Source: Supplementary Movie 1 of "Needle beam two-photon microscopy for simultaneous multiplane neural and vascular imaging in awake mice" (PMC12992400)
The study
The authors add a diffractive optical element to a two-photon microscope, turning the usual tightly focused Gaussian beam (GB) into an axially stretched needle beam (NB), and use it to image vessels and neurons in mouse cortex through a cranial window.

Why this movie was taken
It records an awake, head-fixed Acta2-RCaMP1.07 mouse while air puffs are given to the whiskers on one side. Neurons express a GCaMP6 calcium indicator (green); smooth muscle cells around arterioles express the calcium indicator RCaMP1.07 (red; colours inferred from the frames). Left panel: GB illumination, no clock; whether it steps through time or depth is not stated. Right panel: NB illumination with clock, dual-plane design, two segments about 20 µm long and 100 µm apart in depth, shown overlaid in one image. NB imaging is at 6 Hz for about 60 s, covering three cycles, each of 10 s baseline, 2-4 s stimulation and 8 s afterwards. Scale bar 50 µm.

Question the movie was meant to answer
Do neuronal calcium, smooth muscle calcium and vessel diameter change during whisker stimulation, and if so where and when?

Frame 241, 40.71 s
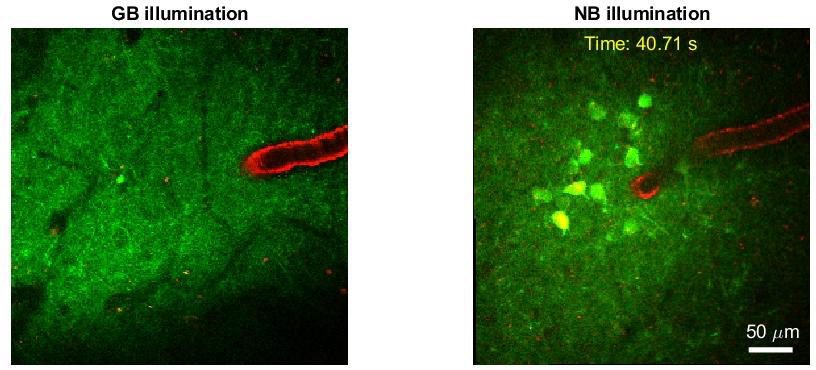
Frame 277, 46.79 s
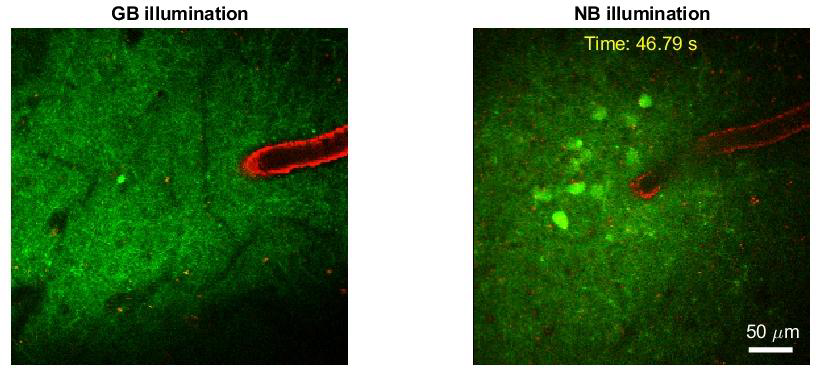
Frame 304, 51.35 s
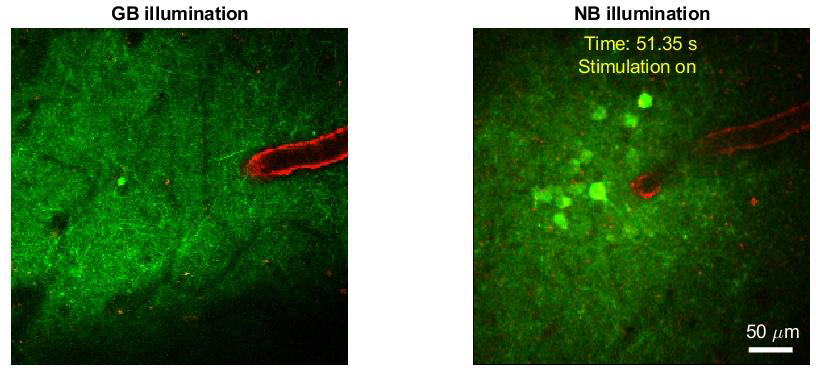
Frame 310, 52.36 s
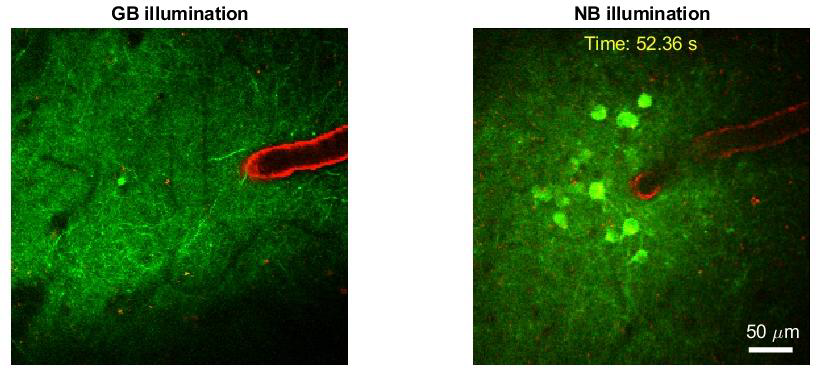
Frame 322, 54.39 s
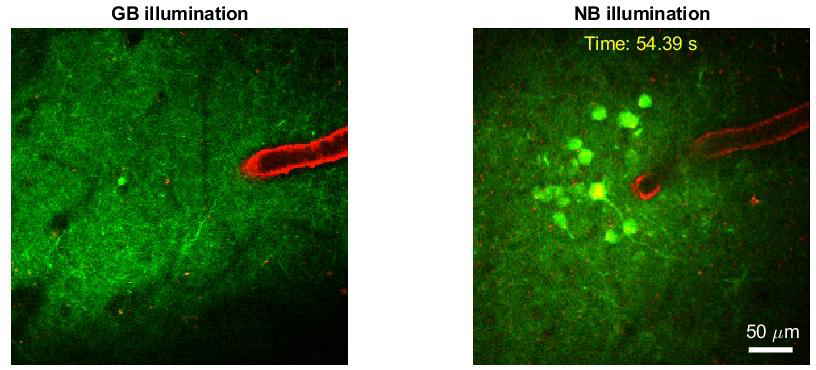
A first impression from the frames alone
The arteriole dilates at two depths while the imaged neurons are quiet. Seen: from about 46.8 to 47.8 s, with no puff, RCaMP1.07 falls about a quarter below rest, the shallow lumen widens to 16–17 µm, and the ring is visibly larger and more complete at 47.8 s. Few somata are bright and none flares. The calcium fall is nearly as deep as in the third puff. Established: vasomotion and arousal-linked neuromodulation can relax arterioles without local spiking. Inference: the drive was intrinsic to the wall, conducted from elsewhere, or came from unlabelled or out-of-plane cells. The tissue shifts about a second later (48.7–49.2 s), so the dilation may precede a movement or arousal event.

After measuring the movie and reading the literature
Brain artery widens while nearby neurons are quiet
With no whisker puff given, a small brain artery relaxed and widened at two depths for about two seconds while none of 14 measured nearby cell bodies became newly active, and this was one of 11 such spontaneous swings counted in the minute.

What cannot be tested comes first. There is no behaviour record, no silencing and no second movie, so the cause of this dilation is open. The finding rests on one event in one vessel.

An arteriole widens when its smooth muscle relaxes, and relaxation begins with a fall in muscle calcium. The first reader saw this at 46.8-47.8 s with no puff, and thought it notable because neighbouring neurons looked quiet. The pixels bear this out. Muscle calcium fell 27% at the penetrating ring and 30% at the pial wall; about half a second later the ring widened 10% and the pial segment 14%. The calcium-then-diameter order matches all three puffs. Textures in both channels stayed stable and a fixed red punctum did not change during the event, so an axial shift does not explain it, although that punctum correlates weakly with the ring signal over the whole movie. The event is near puff size at the ring but about half puff size at the pial vessel.

The imaged neurons were quiet: 0 of 14 soma ROIs had an onset from 45.5 to 48.7 s, even with a lower threshold, and cells bright in green were decaying in unclipped red bleed-through. Neuropil was falling. One cell had fired at 45.3 s.

Neither half is exceptional. Eleven of 15 muscle-calcium dips are clear of the puffs, and from 35 to 47 s they recur about every 3 s; this is the last of that train. About a third of all 3 s windows hold as few soma onsets as the one before this event. Across the 11 unstimulated dips, neuronal onsets before and after are at chance. So the vessel's swings are simply not tracked by this sample of cells.

That does not show absence of neural drive. Puff 1 dilated the vessel fully after one detected soma onset and almost no neuropil change, so the sample misses effective drive. A held-out model from neural traces predicted little of the dilation but fits weakly. Neurons and tissue stirred just afterwards, so an arousal cause remains possible for this event.

The paper plots neurons in full but vessels only as trial averages, which carry an unremarked pre-puff hump at the right time; a separate resting recording shows similar swings. Supplementary images could not be opened. Awake arterioles are known to fluctuate when local activity is silenced, and muscle calcium to oscillate against diameter. This is a clean single example of a known phenomenon. Its practical use is a caution: with three trials, a spontaneous swing this large sits in the pre-stimulus baseline.

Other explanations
1. Unseen local drive (interneurons, other layers, axons, astrocytes) as the trigger. About 40%, overlapping with the best explanation. For: puff 1 shows the sample misses effective drive. Against: neuropil and peri-ring green, which pool many processes, were falling.
2. Arousal or movement sharing a cause with the dilation. About 30%, overlapping. For: registration margins at frames 283-285 and 288-293 (47.8-49.3 s, about 2 display px), two somata and neuropil rise at 48.8 s; PMC4922613 reports short or negative pupil-to-hemodynamics delays. Against: SMC half-fall is 1.2 s before the first margin; across the 11 dips, onsets 0.3-2.5 s afterwards average 1.91 against a null of 1.90. Untested: behaviour video.
3. Axial shift or focus change. Under 3%. Against: stable textures in both channels, punctum unchanged during the event, calcium-then-diameter lag. For, weakly: the punctum correlates 0.32 with ring SMC over the whole movie.
4. Delayed effect of neural activity at 35-44 s, or of soma a at 45.3 s. About 10%. Against: held-out prediction poor; soma a fires at other times without an equal dilation.
5. Neuropil fall exaggerated by absorption from the dilated vessel. About 20% as a partial contributor. Unstimulated neuropil-diameter correlation is -0.43 near zero lag, shuffle 95% limit 0.44. It would not hide soma transients.
6. Anticipation of puff 3, 2.7 s later. About 3%. The dip before puff 2 is only 8%.

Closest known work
PMC7556878 (opened): nearest. Awake-mouse pial and penetrating arterioles keep spontaneous diameter fluctuations when muscimol suppresses neural activity; it cites Winder 2017 for vessel-autonomous oscillations. Same: arteriole swings without local neural activity. Differs: causal silencing, many vessels, no simultaneous SMC calcium with single cells. What is left as new here is only a single simultaneous two-depth example.
PMC8294852 (opened): SMC calcium inversely tracks diameter in spontaneous vasomotion; in ensheathing pericytes diameter follows calcium by about 300 ms; 0.1 Hz rhythms. Here 0.5-0.7 s at event half-times and about 0.35 Hz.
PMC4922613 (opened): global hemodynamic fluctuations in awake visual cortex tied to pupil size with short or negative lags. Possible arousal link; differs in scale and method.
PMC10942987 (opened): SMC calcium oscillations and myogenic vasomotion with neuronal factors attenuated.
PMC13138759 (opened): model of vasomotion from delayed myogenic feedback at about 0.1 Hz.
PMC4188025 (abstract only): oscillatory vasomotion in ear arterioles of conscious mice.
PMC10423917 (abstract only): hemodynamics decoupled from neural activity after L-NAME.
PMC5705345 and PMC10581232: not in the open collection.

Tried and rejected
The first pial-diameter fit followed a wrong centreline and was replaced by a straightened profile that recovers all three puffs. The first GB fit failed and was replaced by an outer-edge measure. Not supported: axial shift, display clipping hiding firing, repeated frames (none), prediction from neural traces, anticipation of the puff, neural quiet or neural rise before unstimulated dips as a group, neuronal bursts after them. Pial-versus-ring order lies within about one frame and is not resolved at 6 Hz. Supplementary images could not be opened.

